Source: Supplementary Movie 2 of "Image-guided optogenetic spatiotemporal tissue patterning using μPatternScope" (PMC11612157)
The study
The authors build a projector (digital micromirror device) that attaches to a microscope and casts software-controlled light patterns onto cultured cells. They pair it with CHO-K1 ApOpto, a clonal Chinese hamster ovary line carrying a blue-light-responsive gene switch (LOVpep/ePDZb) designed to drive expression of a constitutively active human caspase-3, an executioner of apoptosis.

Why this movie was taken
It is the brightfield record of an experiment in which a 2D culture of these cells was lit continuously with a graded blue-light pattern (450 nm LED, maximum about 175 µW/cm²); the text does not state which side is brighter. Single grey panel, no fluorescent marker; companion movies show a dead-cell stain and GFP. 4X objective with 1.5X extra magnification, 37 °C, 5% CO2. One image every 30 min for 24 h; clock at top left in hours:minutes. No scale bar is visible in the frames supplied.

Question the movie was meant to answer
How do the cells look and behave over time at different positions along the light gradient?

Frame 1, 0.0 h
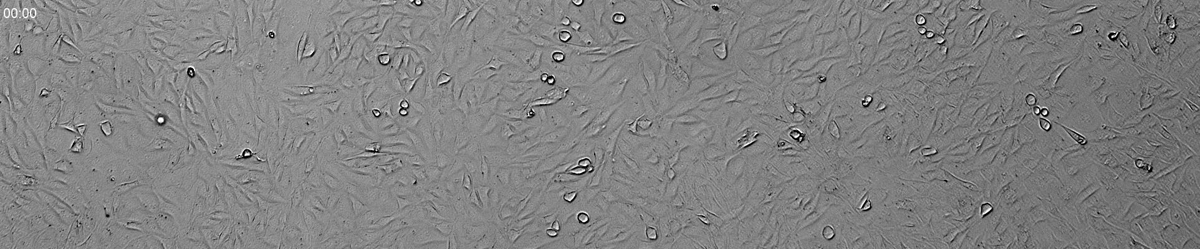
The culture is a near-confluent sheet of CHO-K1 ApOpto cells, each carrying a light-controlled route to its own death. In LOVpep/ePDZ systems generally, blue light unfolds a helix of the LOV domain and exposes a peptide that ePDZ binds; here that pairing should switch on transcription of constitutively active caspase-3. Because this caspase needs no upstream activation, it should cleave cytoskeletal and nuclear substrates once it accumulates, making cells contract, bleb and detach. Transcription and translation come first, so I expect a delay of hours, and the light gradient asks how dose sets the timing and extent of death along the sheet.

At time zero the population looks healthy. Most cells are flat, elongated and well spread, as expected with intact adhesions, although their faint edges also depend on focus and say little about tension. A minority are rounded and refract strongly. The touching pair in the close-up is probably two daughters finishing division, as expected in a proliferating line; other single round cells could be in mitosis, loosely attached or dying, and brightfield alone cannot separate these. The dead-cell stain recorded alongside marks only about a dozen cells, scattered along the strip. Rounded cells likewise show no clear bias toward either end, so they represent baseline turnover rather than a light response.

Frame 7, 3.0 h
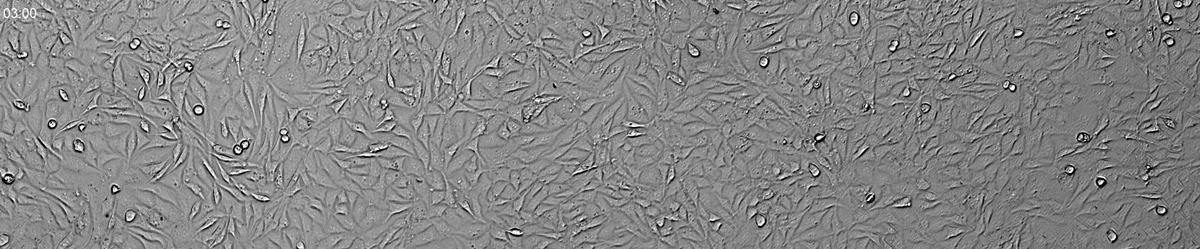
The sheet is still in the lag phase and dividing: three hours of light have produced no widespread contraction or detachment. Rounded cells are replaced rather than accumulating. In the close-up, one cell is round at 1.5 h, and by 2.0 h a flattening, angular cell or pair sits in its place, as expected when a cell rounds for mitosis and its daughters re-adhere. Another cell blebs at 0.5 h, is smooth and round until 1.5 h, then is no longer seen as a round cell. It could have divided or detached. The compact, refractile body nearby persists throughout and is a corpse that predates the light, since the companion dead-cell stain marks it from the first frame.

Caspase-3 is probably being transcribed and translated but remains too scarce to dismantle adhesions. Toward the left end, spindle cells stand out more by 2.5–3 h, possibly early retraction, though ordinary motility or crowding would look similar. The sharper edges that appear sheet-wide within 30 min suggest refocusing rather than a response.

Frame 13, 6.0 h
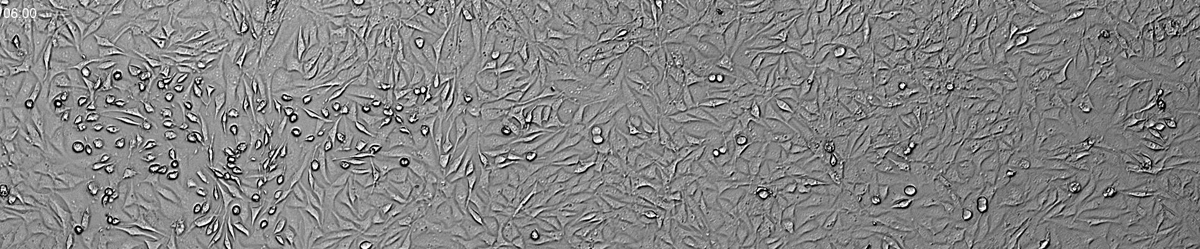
The left part of the sheet has left the lag phase: cells there now retract and round up without re-spreading, as expected once caspase-3 cleaves enough cytoskeletal and adhesion proteins. Scattered contracted cells are evident by 4 h, and by 5 h they form a dense patch that thickens further by 6 h. In the close-up, one spindle cell shortens to an oval at 4.0 h, is round by 4.5 h and stays round through 6.0 h. Divisions behave differently: the single round cell at 3.0 h becomes a pair at 3.5 h, takes no dead-cell dye, and no round pair remains there at 4.0 h.

Many contracted cells keep thin tails and hold their positions, so contraction precedes detachment. Some outlines turn knobbly, probably from blebbing. Brightfield cannot confirm death, but in the companion dead-cell stain of the same field the marked cells rise from about 30 at 3 h to about 145 at 6 h, almost all of the increase in this patch, so dye begins to leak in around the time of rounding.

Cells farther right remain spread, with only scattered round cells, so the left is probably the brighter side. Spread cells also border the patch at its far left and above; those margins may receive less light, but nothing here maps it. The spindle cells noted at 2.5–3 h now look more like early retraction.

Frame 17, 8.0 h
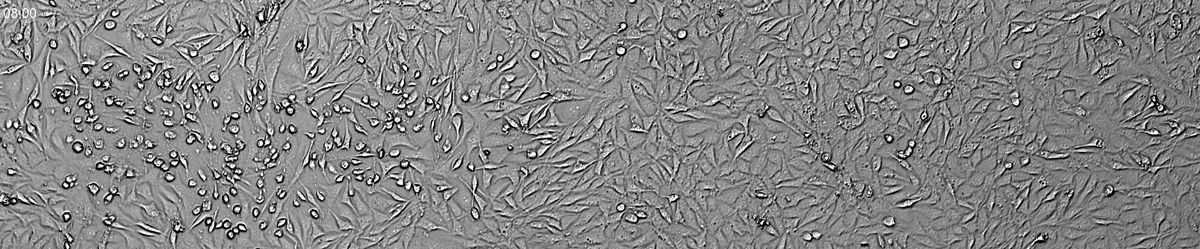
The responding zone is filling in and extending modestly, as expected if cells under dimmer light take longer to accumulate enough caspase-3, though lower cell sensitivity or signals from dying neighbours could also contribute. Contracted cells that were scattered along the right flank at 6 h form a denser band by 8 h. The patch also climbs upward along this flank, where cells still spread at 6 h have rounded by 8 h, so its upper border is a moving front and not a fixed edge. Once begun, rounding can be fast: in the close-up, an elongated cell at 7.5 h has become a compact oval by 8.0 h.

Neighbours are far from synchronous. Some flat cells and tailed spindles persist among rounded ones, probably reflecting cell-to-cell differences in transgene expression or caspase tolerance. Several cells already round at 6 h remain in place at 8 h, so contraction is outpacing clearance.

Farther right, the sheet stays spread and apparently proliferative: a round pair at 6.5 h near mid-strip is gone by 7.0 h, consistent with daughters flattening. Cells at the very top and far left remain largely spread.

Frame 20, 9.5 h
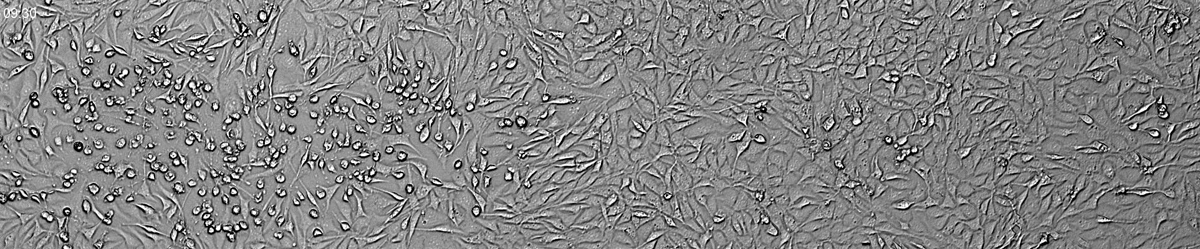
Cells in the death zone now appear to be moving beyond contraction, with some rounded cells collapsing. In the close-up, a smooth, refractile round cell at 8.0 h is reduced to a dim crescent by 8.5 h. Three stacked round cells also become ragged and lose contrast, the lowest by 9.0 h and the others by 9.5 h. This is probably the switch from apoptosis to secondary necrosis, common in cultures without phagocytes; in other cells caspase-3 can trigger it by cleaving DFNA5 (PMC5216131). It is not the first leak: in the companion records the crescent cell has held dead-cell dye since at least 6.0 h while keeping its GFP, which fades only as the cell collapses. Small molecules therefore enter hours before the cytoplasm escapes. The remnants stay in place, so clearance still lags.

New cells keep contracting: one tailed cell is compact by 9.0 h and round by 9.5 h, while a long neighbour draws in its body but keeps a thin tether. The rightward front advances only slightly, with a few more compact cells at its edge.

Well beyond it, proliferation continues: a round cell at 8.0 h is a dye-free doublet at 8.5 h, with angular, flattening cells there by 9.0 h. Caspase-3 there probably remains below the contraction threshold.

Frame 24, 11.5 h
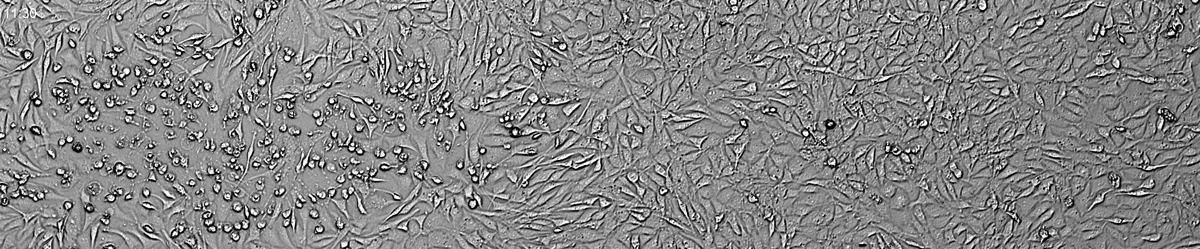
Death in the left-hand zone is moving further into its terminal phase, with rounded cells swelling and lysing where they sit. In the close-up, one refractile cell shrinks to a small dark body by 10.5 h and acquires a wide, pale halo by 11.0 h. Another, still refractile at 10.5 h, is replaced by a broader pale disc at 11.0 h. Both suggest secondary necrosis: a failing membrane balloons around what may be condensed chromatin. The companion records favour this over a corpse merely drifting out of focus, because each cell loses its GFP at 11.0 h while its dead-cell dye stays strong. Both had taken up that dye well before, so permeability to a small dye precedes loss of the cytoplasm.

Cells also keep entering the program. One spindle shortens by 10.0 h and is compact by 11.0 h, while a flat cell spread until 11.0 h is a granular heap by 11.5 h. This stagger probably reflects different times to reach a lethal caspase-3 level.

Compact cells thicken the right flank with little further advance. Beyond it, the sheet remains spread; a round pair at 11.0 h is gone by 11.5 h, consistent with division.

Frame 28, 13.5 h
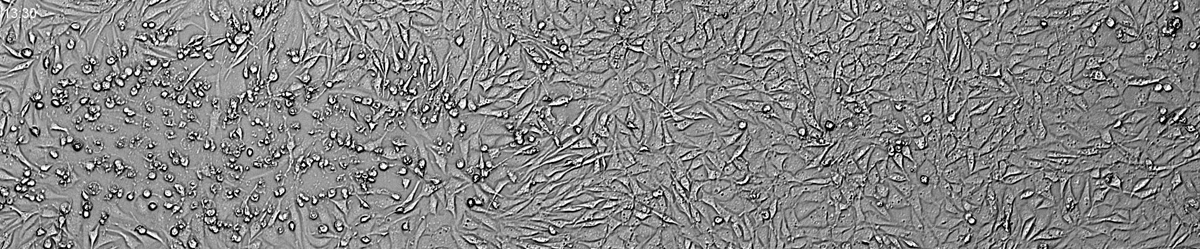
Killing is now mostly playing out within territory already committed, while the right-hand front has slowed to a creep. In the death zone, many rounded cells have become smaller, grainier and less refractile, yet their remnants stay put. The companion GFP record shows these cells emptying through the core of the zone, so this is largely lysis. The slow front suggests that cells under dimmer light hold caspase-3 below a lethal level, perhaps because degradation and dilution by division offset synthesis, though a slow, delayed response remains possible.

The close-up just beyond the front shows this mixed fate. An angular, refractile cell at 11.5 h spreads a broad lamella by 12.0 h and is nearly flat by 12.5 h, so compact shape here is not necessarily a death commitment. A granular spindle also stays attached throughout. Nearby, a dark-rimmed round cell persists to 12.5 h, then gives way to a cluster of smaller bodies by 13.5 h. Dead-cell dye marks this spot throughout the interval, so a corpse is breaking up or being joined by others, not a cell newly dying.

Farther right, transient round cells at 12.5 h are gone by 13.0 h, and a new round pair appears at 13.5 h, consistent with continued division.

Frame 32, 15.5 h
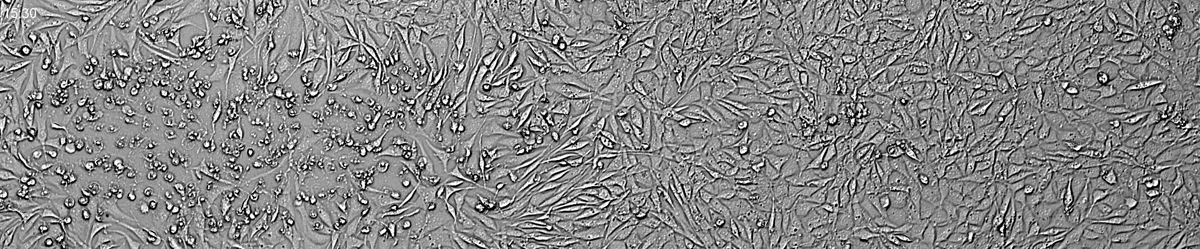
Two processes now overlap along the stalled front: committed cells finish dying while surviving cells hold or take up the space between them. In the close-up, a spread cell shortens by 14.5 h into a compact, refractile body, and a flat neighbour narrows over the same period, so caspase-3 is probably still crossing the contraction threshold in latecomers. Two older corpses move to the next stage. One round cell gains a wide, pale rim by 15.0 h and only a small body remains at 15.5 h, while another swells at 15.5 h, both consistent with secondary necrosis.

Yet a large angular cell stays spread throughout, and another spreads a broad fan by 15.0 h among rounded neighbours. These survivors may express less caspase-3, tolerate more, or have migrated in; freed substrate would favour spreading.

Far to the right, the round pair seen at 13.5 h is gone by 14.0 h, as expected if its daughters re-adhered, and the sheet remains spread.

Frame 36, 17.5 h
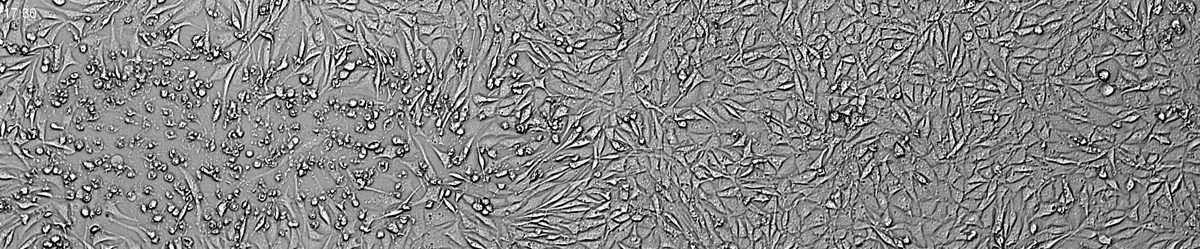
Death at the slow front continues cell by cell, and the boundary has advanced little, supporting a caspase-3 dose that stays sublethal for most cells beyond it. In the close-up, a flat granular cell draws into a compact rod by 16.5 h and is flanked by small bodies by 17.0 h, when the companion dead-cell stain marks it. An angular cluster beside it becomes tightly packed round bodies by 16.0 h, but these bodies already carried dead-cell dye before 15.5 h; corpses are being gathered together there, perhaps by neighbours moving against them. Other cells shorten gradually instead: a long-tailed cell becomes a stubby spindle over about an hour, so collapse speed varies even among neighbours.

Lysis is abrupt. A small compact cell, also already dye-marked, gives way to a pale sphere with a dark crescent at 16.0 h, then a granular remnant by 16.5 h. Deep in the death zone, a cell refractile until 17.0 h becomes a broad pale disc at 17.5 h, again suggesting secondary necrosis.

The far-right sheet stays spread, but one round cell there persists throughout, too long for typical mitosis. It takes up only faint dead-cell dye and keeps its GFP, so it is probably arrested or slowly dying as background turnover.

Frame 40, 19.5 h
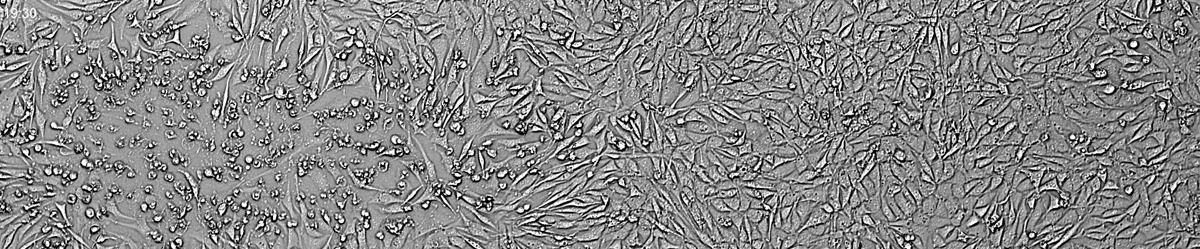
Survivors are now moving along the margins of the corpse field while the right-hand death front creeps at most. In the close-up, at the zone's upper margin, two thin, flat cells with visible nuclei keep their spread shape; one creeps toward the cleared centre, and the chain of rounded corpses ahead of it shifts the same way by about a cell diameter in 2 h, probably pushed or dragged by its advancing edge. Most corpses elsewhere hardly move, so this is local traction rather than drift. These cells have presumably kept caspase-3 below the contraction threshold so far, and the vacated substrate gives them room to migrate.

Other flat cells are less stable. One pale, fan-shaped cell narrows into a thicker spindle by 19.0–19.5 h, and another draws into a compact rod by 18.5 h. Either could be late caspase-driven retraction or just reshaping during migration. Of two adjoining round cells, only one enlarged body with a dark crescent remains at 18.5 h and it looks granular by 19.5 h, suggesting detachment of one and secondary necrosis of the other.

Far right, a round pair at 18.0 h is gone by 18.5 h, consistent with continued division.

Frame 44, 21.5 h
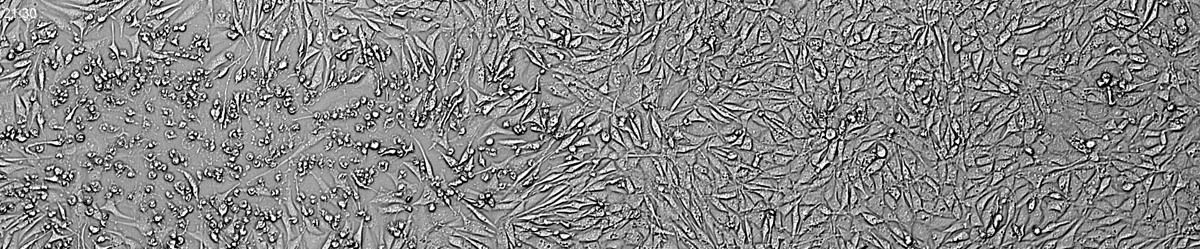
Cells at the slow front keep dropping out one by one, including some that had stayed spread for many hours, so resistance here is at least partly a delay. In the close-up, a flat triangular cell visible at 20.0 h narrows to a spindle by 21.0 h and thickens further by 21.5 h. A small elongated cell becomes oval by 20.5 h and smooth and round by 21.0 h; it already carries dead-cell dye in the companion record, so this rounding is not mitosis. The neighbouring spindle shrinks abruptly to a small body between 20.0 and 20.5 h and never re-spreads, which fits caspase-driven collapse. A large flat cell beside them stays spread throughout, probably because its caspase-3 remains below threshold.

The boundary creeps only slightly, and corpses in the death zone remain mostly in place. Far beyond it, elongated cells form a conspicuous rosette around compact bodies by 21.0 h; these bodies are dye-marked corpses at a spot where dead cells had gathered earlier. A swollen cell cluster near the far end turns strongly dye-positive at 21.0 h and collapses by 21.5 h. These look like isolated local events, perhaps background death, rather than a new front.

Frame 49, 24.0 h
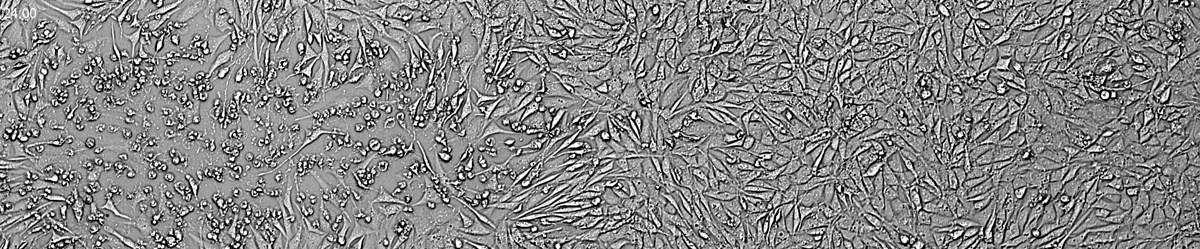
Survivors within the death zone are still failing at 24 h, after many hours among corpses. In the close-up at its left flank, a thin, flat cell stays spread until 23.0 h, collapses into a ragged, granular heap by 23.5 h and is narrower by 24.0 h; a pale neighbour thickens into a refractile rod by 24.0 h. The long delay and fast collapse fit slow caspase-3 build-up followed by abrupt loss of adhesion. Some thin, spread cells among the corpses were therefore probably only late. Yet a triangular cell with a long tail stays spread throughout and takes no dead-cell dye, and most corpses remain attached.

The right-hand boundary creeps a little further. The margins that were spread at 6 h have changed more: dead cells now extend across the far left and up to the top of the left half, mixed with survivors, so those were slow-responding borders and not fully protected ones. Beyond the right boundary the sheet stays dense and spread, with scattered dead cells, and a round pair at 23.0 h is no longer distinct by 24.0 h, consistent with division. Over 24 h, then, the gradient yields a death zone with a ragged, mixed-fate border, probably reflecting a dose threshold blurred by cell-to-cell variability and migration.

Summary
CHO-K1 ApOpto cells convert blue light into transcription of active caspase-3, so death should depend on how much enzyme each cell accumulates. For about 3 h the sheet stayed spread and dividing, consistent with a lag for transcription, translation and build-up. From about 4 h, cells on the left contracted and rounded without re-spreading; by 8 h they formed a dense patch extending modestly rightward and upward. The companion dead-cell stain of the same field marks these cells around the time they round: about 30 marked cells at 3 h, 145 at 6 h, 430 at 13.5 h and 670 at 24 h. From about 8.5 h, rounded cells shrank, turned granular or ballooned; companion GFP is typically lost 6–8 h after dye entry, consistent with slow permeabilisation followed by secondary necrosis. After about 9 h the right-hand front only crept, while the upper and far-left margins slowly filled with dead cells. Most corpses stayed attached, and some spread cells persisted or moved among them. Farther right, the sheet remained dense, with transient, dye-free round pairs consistent with division and a slow accumulation of scattered dead cells. Caspase-3 activity itself is inferred.

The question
Largely answered for shape and timing. Position strongly affects behaviour: left-side cells round first and most completely (6–8 h), flank, upper and far-left cells follow later and less uniformly (8–24 h), and most cells farther right stay spread through 24 h. The 0 h frame shows no such bias, and the 8, 13.5 and 24 h frames show the division most clearly. The left is therefore probably brighter; its far-left and upper borders respond late, so they are not sharp pattern edges and may receive dimmer light. A light gradient seems to give a ragged, threshold-like border rather than evenly graded shapes. In the study's companion game movie, squares not yet lit hold only sparse dead cells, which supports light as the cause. Without a light map or caspase reporter here, I cannot assign doses or prove that apoptosis drives the death.

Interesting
1. Border cells look elongated and aligned in streams, some pointing toward the depleted zone (13.5–24 h), yet do not refill it. Invaders may be killed by continuing light, or corpses may block them; one flat cell did push a chain of corpses inward (17.5–19.5 h). Low to moderate confidence: some alignment existed at 0 h. Test: track cells after switching off the light, with and without washing corpses away.

2. Spread cells can collapse abruptly after many hours among corpses (23.0–23.5 h). Slow caspase-3 build-up, late entry into brighter light, or toxic products from dying neighbours could explain this. With another inducible caspase switch, variable expression of the switch and the ratio of XIAP to caspase-3 explained most such heterogeneity (PMC8748834). The delay is clear in individual cells; its cause is uncertain. Test: track a caspase-3 activity reporter in single cells, add a caspase inhibitor, and apply conditioned medium to unlit cells.

3. Round cells beyond the front that flatten again, without taking dead-cell dye, suggest division under weaker light. Sublethal caspase-3 may be tolerated or diluted by division. Yet stained cells in the right-hand part rise from about 15 at 3 h to 120 at 24 h, so dim light may still kill a few, or this may be ordinary turnover. High confidence for division, low for dilution. Test: combine lineage tracking with a caspase reporter, block division under uniform dim light, and include an unlit strip.

